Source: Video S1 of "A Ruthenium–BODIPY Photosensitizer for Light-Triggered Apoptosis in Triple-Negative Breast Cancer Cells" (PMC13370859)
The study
The authors make RuB3, a ruthenium-bipyridyl-BODIPY complex intended as a photosensitizer for photodynamic therapy (a compound meant to produce reactive oxygen species when lit), and test it in cultured breast cell lines.

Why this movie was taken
To follow living MDA-MB-231 cells (human triple-negative breast cancer line) over time after RuB3 was added. Single greyscale panel from a Nanolive imaging system, which the text describes as working without dyes or labels; such systems map refractive index, so brightness is not a marker for any one molecule. (A related figure legend calls the images fluorescence; the text does not.) The dose and light exposure for this movie are not given in the main text, and no untreated control is shown. The recording is stated to cover about 800 min; a printed caption says every 20 minutes becomes 1 second of video. No clock or scale bar is visible in the frames supplied.

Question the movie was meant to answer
Does the appearance of the cells change after RuB3 is added, and if so how and when?

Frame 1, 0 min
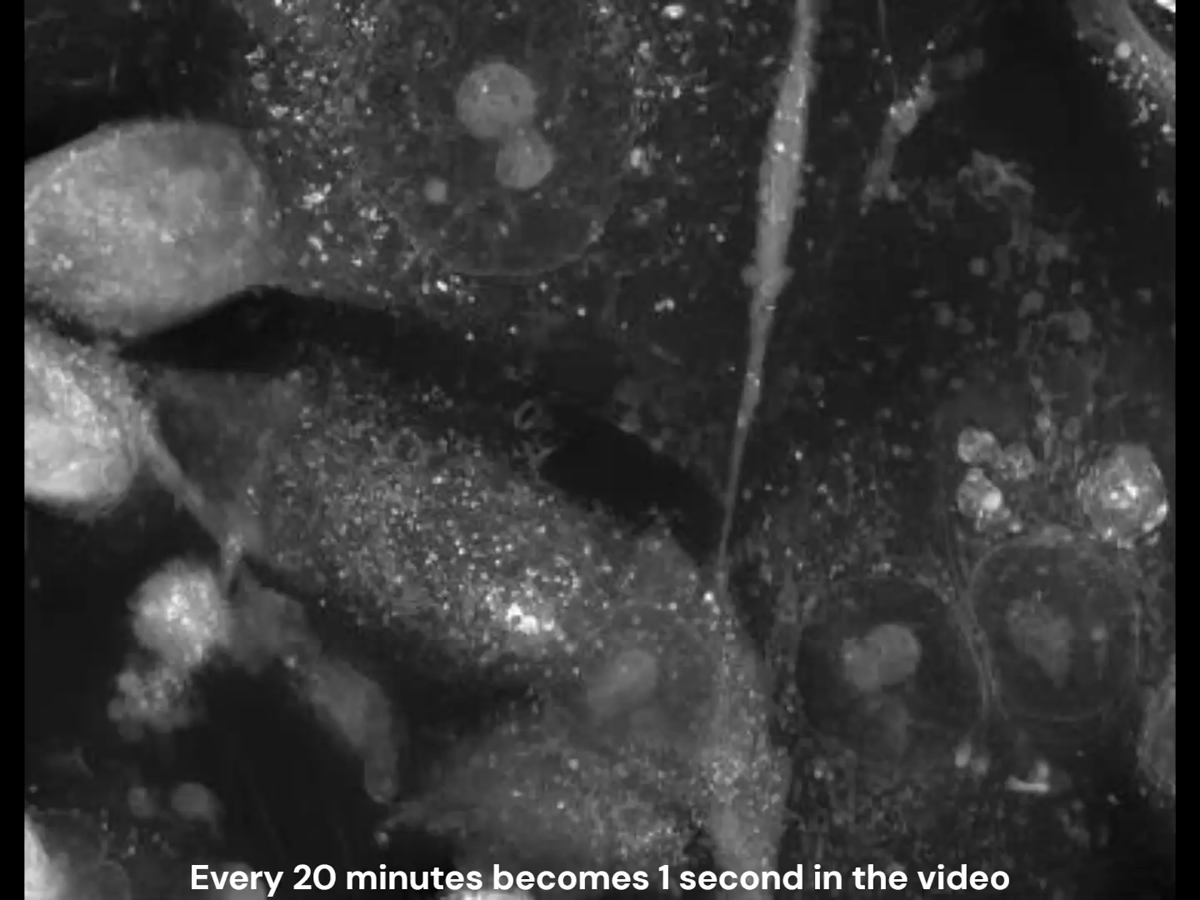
These MDA-MB-231 cells are mostly alive and spread at the start, each held flat by adhesion to the substrate and an actin cytoskeleton that balances membrane tension. Contrast probably reports refractive index, so dense material stands out without a label. Several large, pale nuclei keep a smooth, intact envelope around dense nucleoli, where ribosomes are made, and their cytoplasm is full of fine, refractile granules, probably lipid droplets and lysosomes with some mitochondria. One cell, or a long process of one, is drawn out into a thin strand between neighbours, as expected of this mesenchymal-like, migratory line.

The population is already mixed. Thick, rounded cells sit beside the flat ones; they could be loosely attached, preparing to divide or stressed. Below them, a dense, granular body with a lobed cluster beside it looks like a blebbing cell or debris, and vesicle-filled spheres lie against two nuclei on the other side. Such features cannot be blamed on RuB3 from one frame.

RuB3 is designed to turn light into reactive oxygen species, which in other cells oxidise membranes and proteins and can trigger death. The test is whether intact cells now round up, bleb, shrink or lose their nuclear outlines; without a control or stated illumination, timing alone cannot prove cause.

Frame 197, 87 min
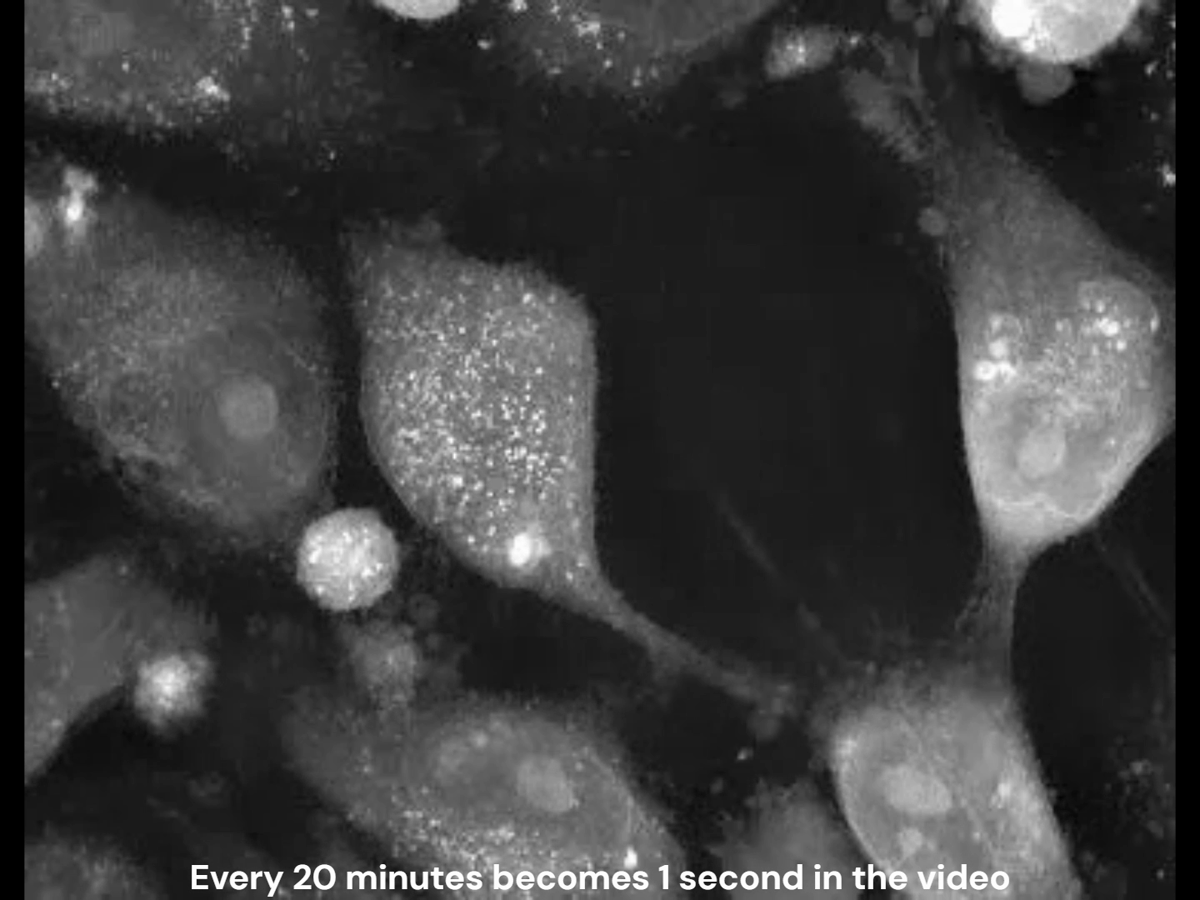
The cells are pulling in their spread margins and losing contact with each other, while staying alive enough to keep their internal organisation. The two flat cells whose nuclei lay side by side draw in and thicken, one from about 44 min and its neighbour mainly after 58 min; the first keeps a narrow stalk toward the second. The large cell above withdraws, the thin strand disappears, and a cell-free gap opens. The granular cell also narrows to a compact body with a long tail. Actomyosin contraction with weakening adhesions probably drives this, though migration could contribute. The higher contrast fits thicker, denser cytoplasm.

The response is uneven: one thick cell at the edge withdraws its process by about 20 min and flattens by 29, so its early rounding was reversible. The dense granular body below it moves apart from its lobed cluster by about 13 min, loses the pale blebs on its surface and is a smooth sphere by 57, probably a dying cell or remnant. Nuclear envelopes and nucleoli remain visible in several cells, arguing against widespread lysis. RuB3 stress is possible but unproven.

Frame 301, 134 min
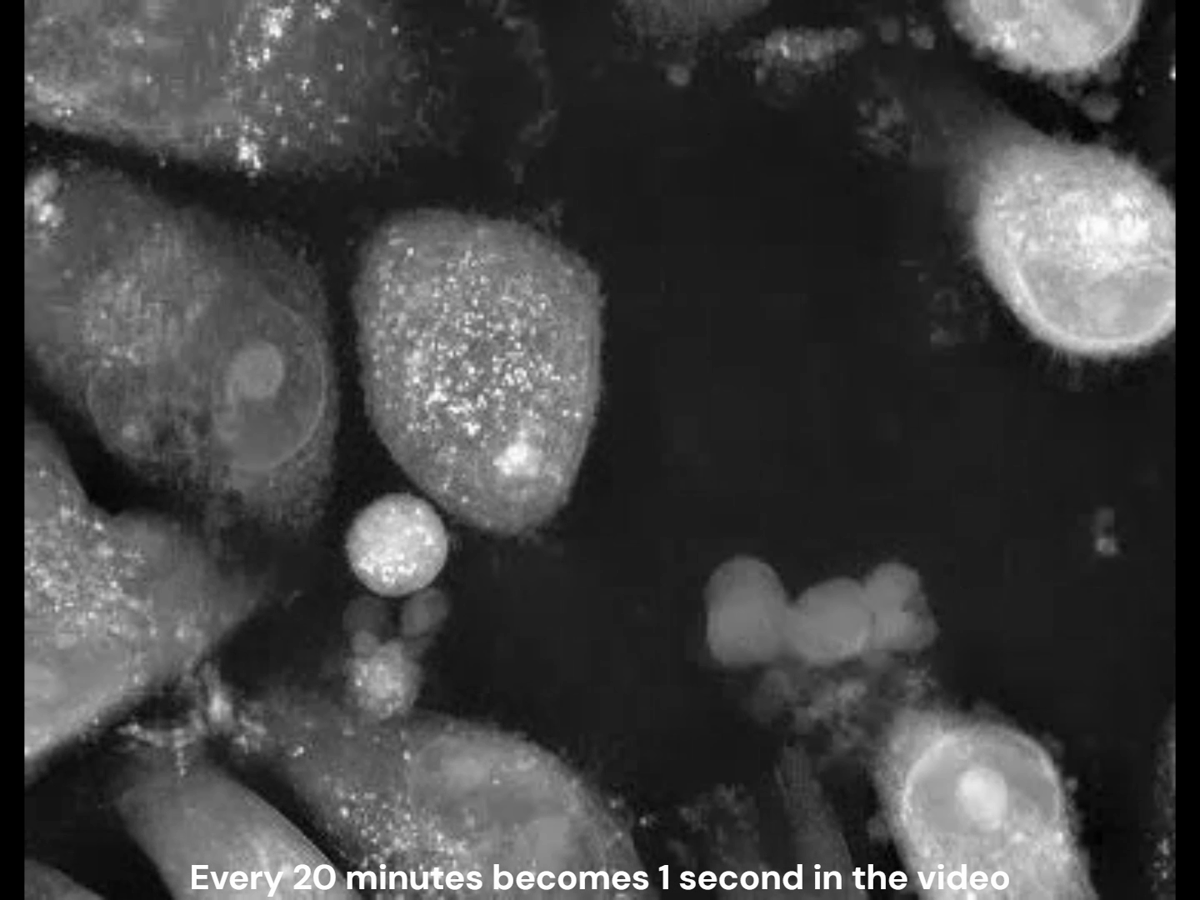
The contracting cells now lose their last connections, and one begins to bleb. The stalk joining the neighbouring cells thins to a thread by 100 min; the upper cell then snaps back into a dense, rounded body by 104 while the thread still spans the gap, fading over the next 10 min. So the main adhesions gave way before the thread did, under actomyosin tension. Fine hairs fringe the cell's margin, probably retraction fibres or filopodia. The granular cell loses its tail between about 91 and 100 min, consistent with the same failing adhesions.

From 95 min, smooth, pale spheres appear at the lower cell's withdrawing edge, then enlarge and regroup, changing shape from one image to the next. Their lack of granules suggests blebs: membrane lifted off a weakened cortex and filled with cytosol. The cluster stays at that end of the cell, with smaller vesicles bridging the space, so most spheres are probably tethered rather than shed. Oxidative damage or early apoptosis could cause this, but neither is shown.

The blebbing cell and the rounded one keep clear nuclear envelopes, and the former's nucleolus stays distinct, so nuclear breakdown has not followed. Meanwhile a granular cell at the opposite edge advances, so motility persists and collapse is not universal.

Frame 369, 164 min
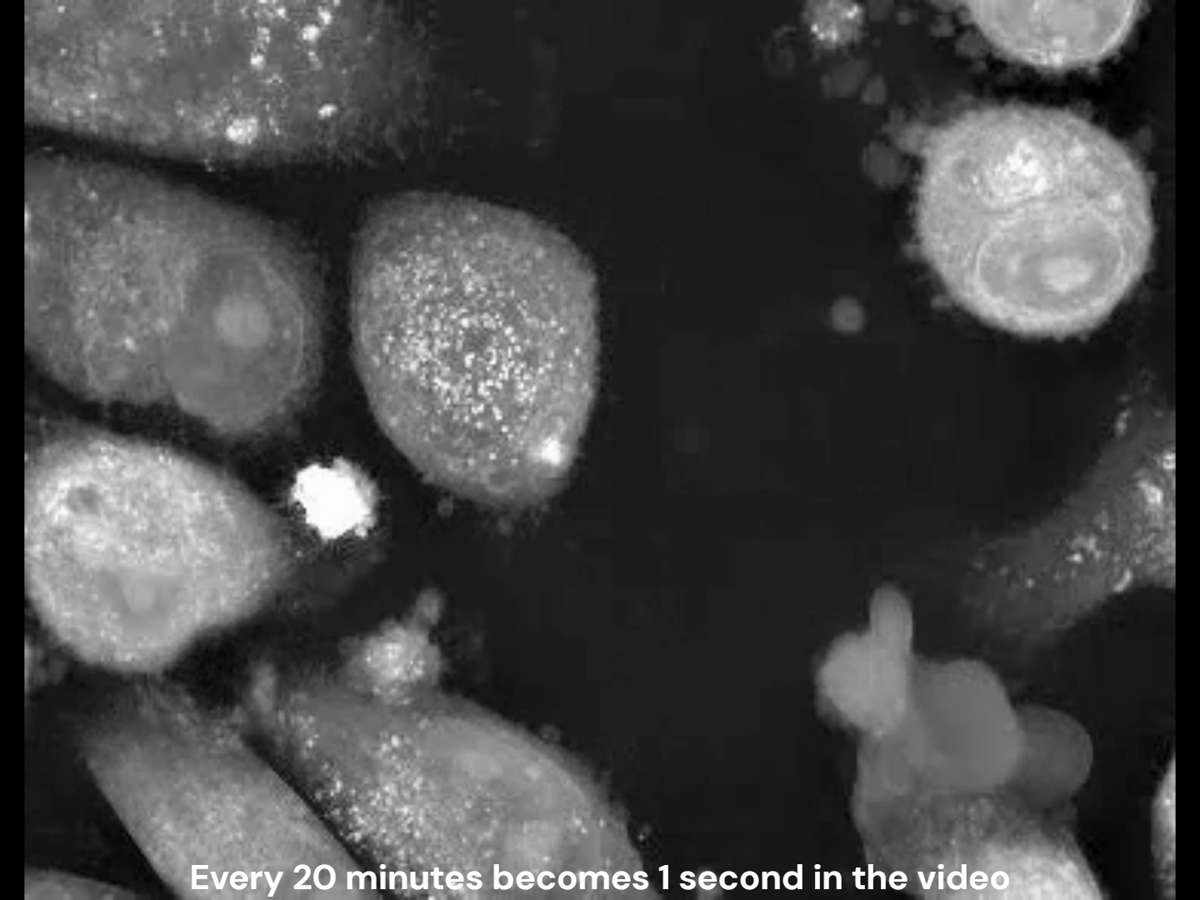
Contraction spreads to another cell while the two already retracting ones bleb more. The cell at the field's edge keeps a pointed process and a bridge to its neighbours until 159 min, then pulls into a dense teardrop by 164. Such an abrupt recoil suggests that adhesions gave way under stored actomyosin tension.

The lower cell's blebs swell, merge and re-form within minutes, some approaching nuclear size, and remain clustered at its end. Cytosolic pressure is probably still pushing membrane off a weak cortex. The upper cell loses its tail, becomes nearly spherical and grows small blebs, yet retains a nuclear outline and nucleolus.

The detached sphere shrinks from 149 min into a knobbly, very dense body, probably by losing water as a dying cell or fragment condenses. Apoptosis is plausible but unproven. Another granular cell spreads into the gap from 154 min, so the response remains uneven.

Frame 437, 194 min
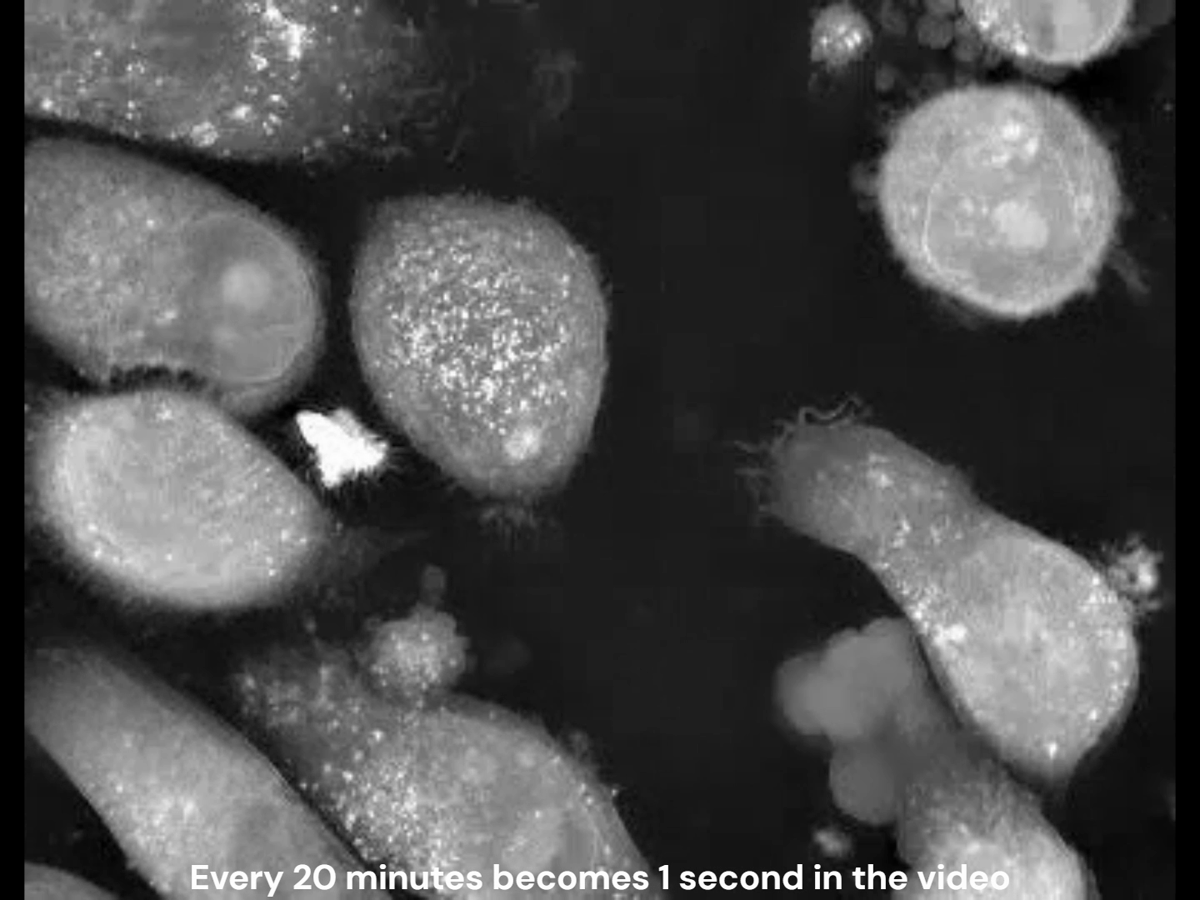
The granular cell at the field's edge makes most of a migration step, so adhesion, polarity and contractility still work in it. It pushes a thin process into the gap from about 169 min, tipped by curling hairs, probably filopodia or ruffles. Its thick body stays behind until 189, then draws in by 194, leaving the cell pear-shaped with a pointed rear still reaching down beside the blebbing cell. Actin assembly probably drives the front, and myosin pulls the body forward against adhesions that have not all released.

The neighbouring blebbing cell keeps reshaping its blebs within minutes without bursting. Most form at the end facing the gap, but pale blebs also balloon from its flank, as at 171, 180 and 187 min, so the blebbing is biased rather than strictly polarised. Bleb-driven motility is an alternative to early death, though the cell does not advance. The spherical cell loses most of its small blebs and still has a nuclear envelope and nucleoli; its broader nuclear outline may only reflect rotation.

The teardrop cell relaxes into a smooth oval, so my reading of spreading contraction was too strong. Only the shrunken body, now angular, still looks dead. Widespread RuB3 toxicity is not evident yet.

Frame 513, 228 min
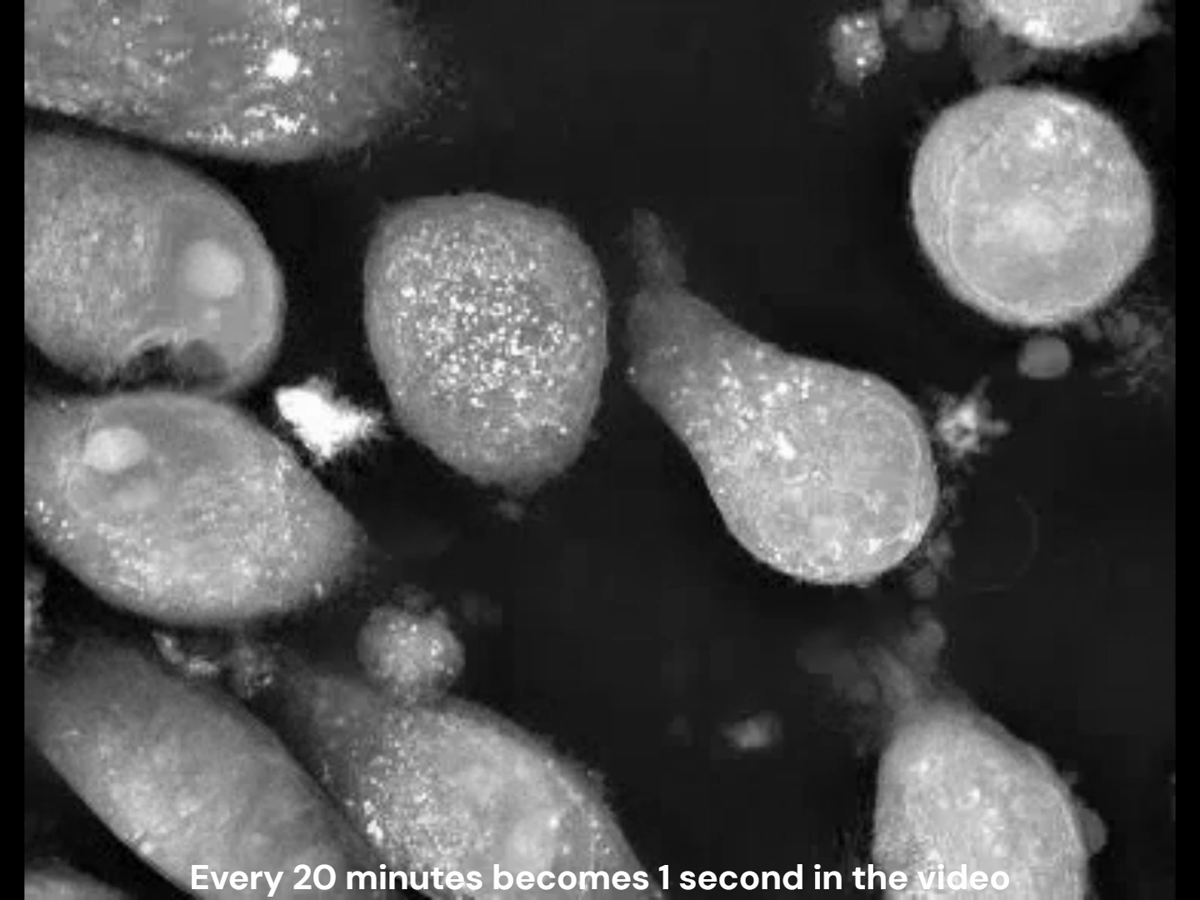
The granular migrating cell starts a second step. Its front pushes toward the central granular cell between 200 and 222 min, led by curling filopodia or ruffles, while its tapered tail holds beside the blebbing cell. By 228 the tail has let go and the nucleus-containing body has jumped forward, the sequence expected when actin-driven extension stretches a cell until myosin pulls its last adhesions loose.

The blebbing cell loses its largest blebs by about 205 min, leaving a narrowing, wispy end. Cortical actin probably reassembled beneath the membrane and pulled it back, so the blebbing looks reversible, though some loss could be shedding. Small blebs still come and go at the end and flank.

The oval cell's nucleus and prominent nucleolus become clear as it lengthens, perhaps through flattening or a focal change. The spherical cell stays round with its nuclear outline intact: stressed perhaps, but not visibly dying.

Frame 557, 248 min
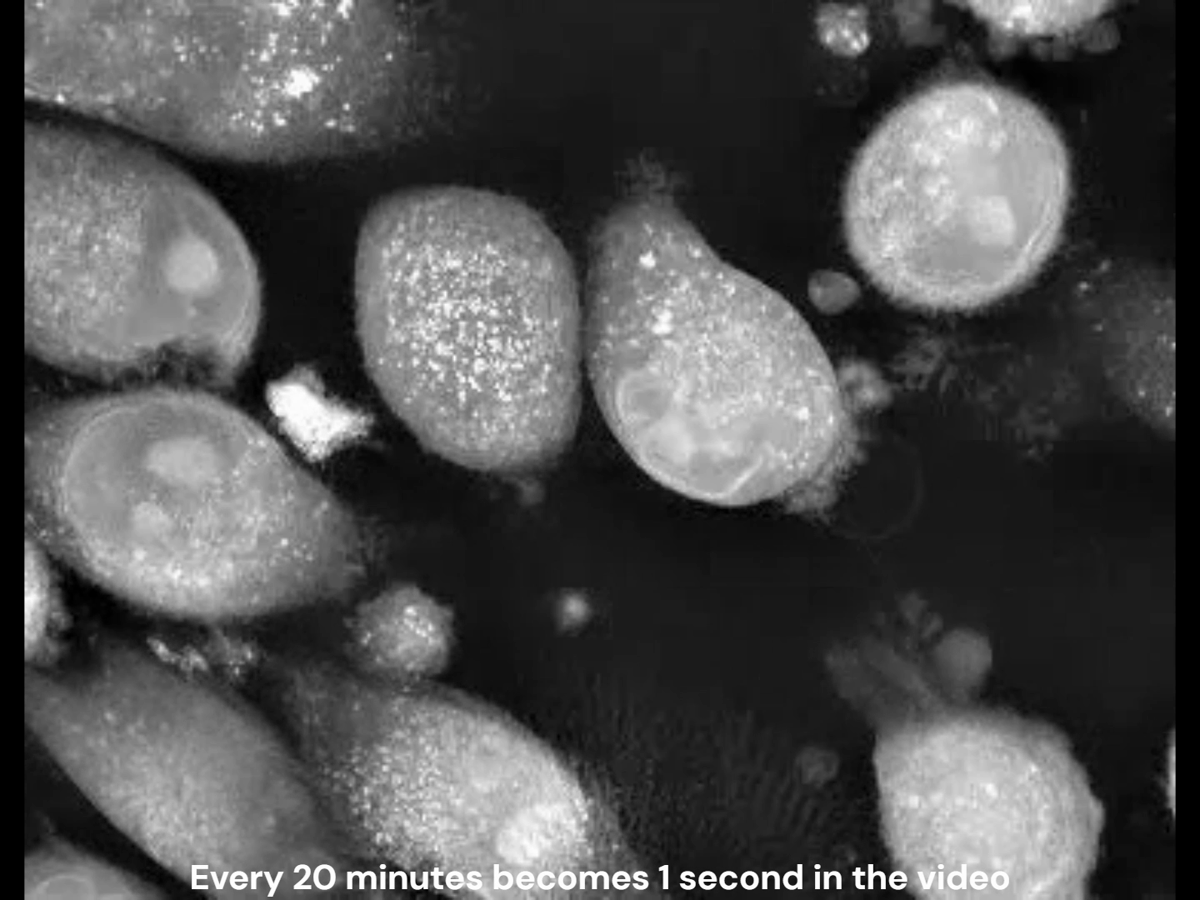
The granular migrating cell completes its second step and gathers itself against the central granular cell. Its narrow front shortens and broadens while the body moves up, and by 238 min the two cells lie flank to flank with only a narrow gap between them. Actomyosin is probably pulling the body toward adhesions made at the front. The nucleus still trails, with its envelope and nucleoli visible, and lobed material stays close to the rear, perhaps retracted tail membrane or shed fragments.

The blebbing cell shortens into a rounder body, and new blebs appear on its end and flank at 235 min and again at its end by 248. I called its blebbing reversible, but "recurring" fits better: the cortex seems to repair and then fail again.

Another cell enters from the edge behind curling hairs, probably filopodia or ruffles, so motility persists. The spherical cell shifts toward its neighbours, probably loosely attached, and looks slightly smaller, which could be a focal effect; its nucleus remains intact. Nothing here shows new death.

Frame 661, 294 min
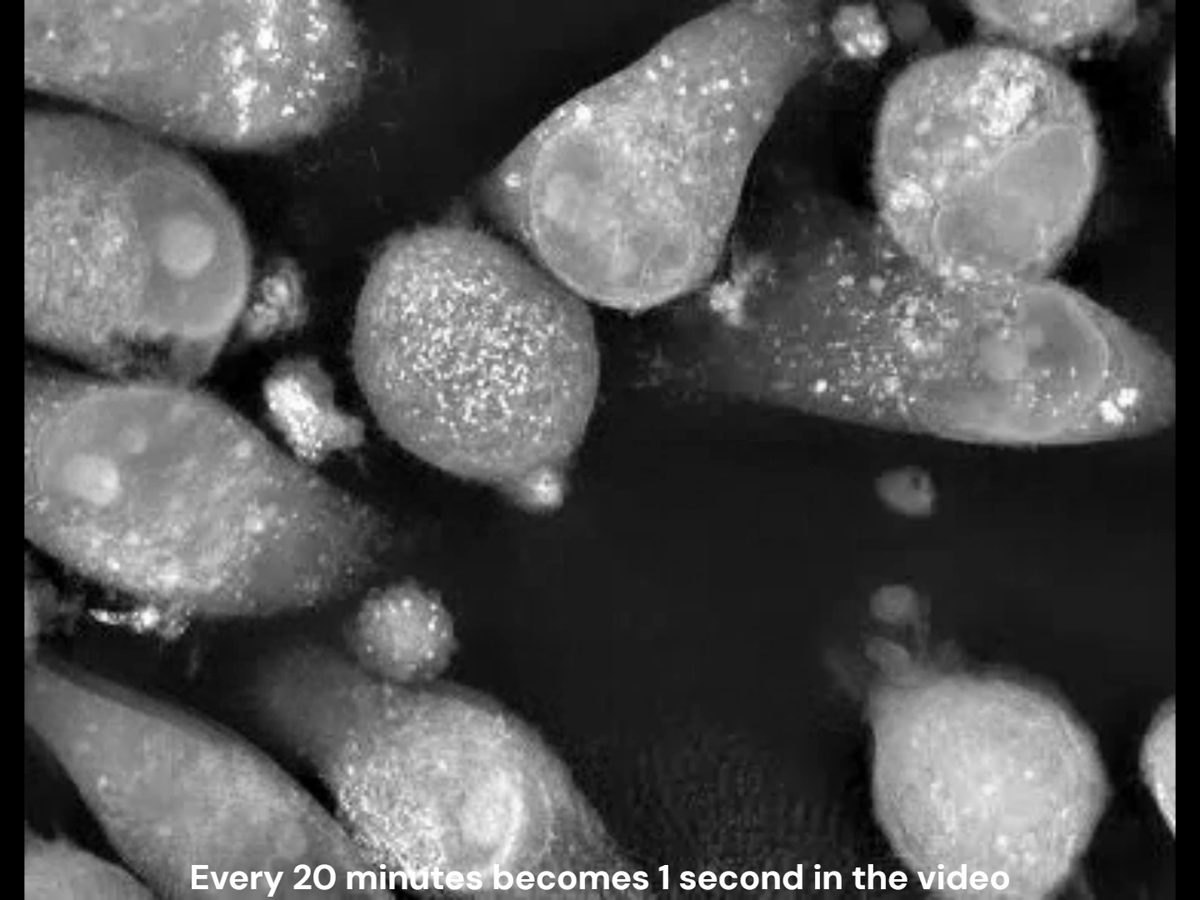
The granular migrating cell turns away from the central granular cell and starts a third step, so their contact was brief. Its front broadens by 255 min, splits into two corners by 263, and then one wins, lengthening into the open gap by 294 while the other shrinks to a pointed shoulder. Competing actin-rich fronts probably settled on one; contact inhibition of locomotion may have helped. The nucleus still trails intact, and lobed material follows the rear, suggesting tethered membrane more than freely shed fragments.

The incoming cell moves fastest from 255 to 271 min, bringing its nucleus into view, then extends a thin, granule-poor lamella while its nucleus advances little. It meets the spherical cell, whose nuclear outline becomes clearer with granules clustered opposite, perhaps through rotation or a focal change.

The blebbing cell enlarges blebs at 278–286 min that are mostly gone by 294, another recurrent cycle. Active migration and intact nuclei still argue against general RuB3 toxicity.

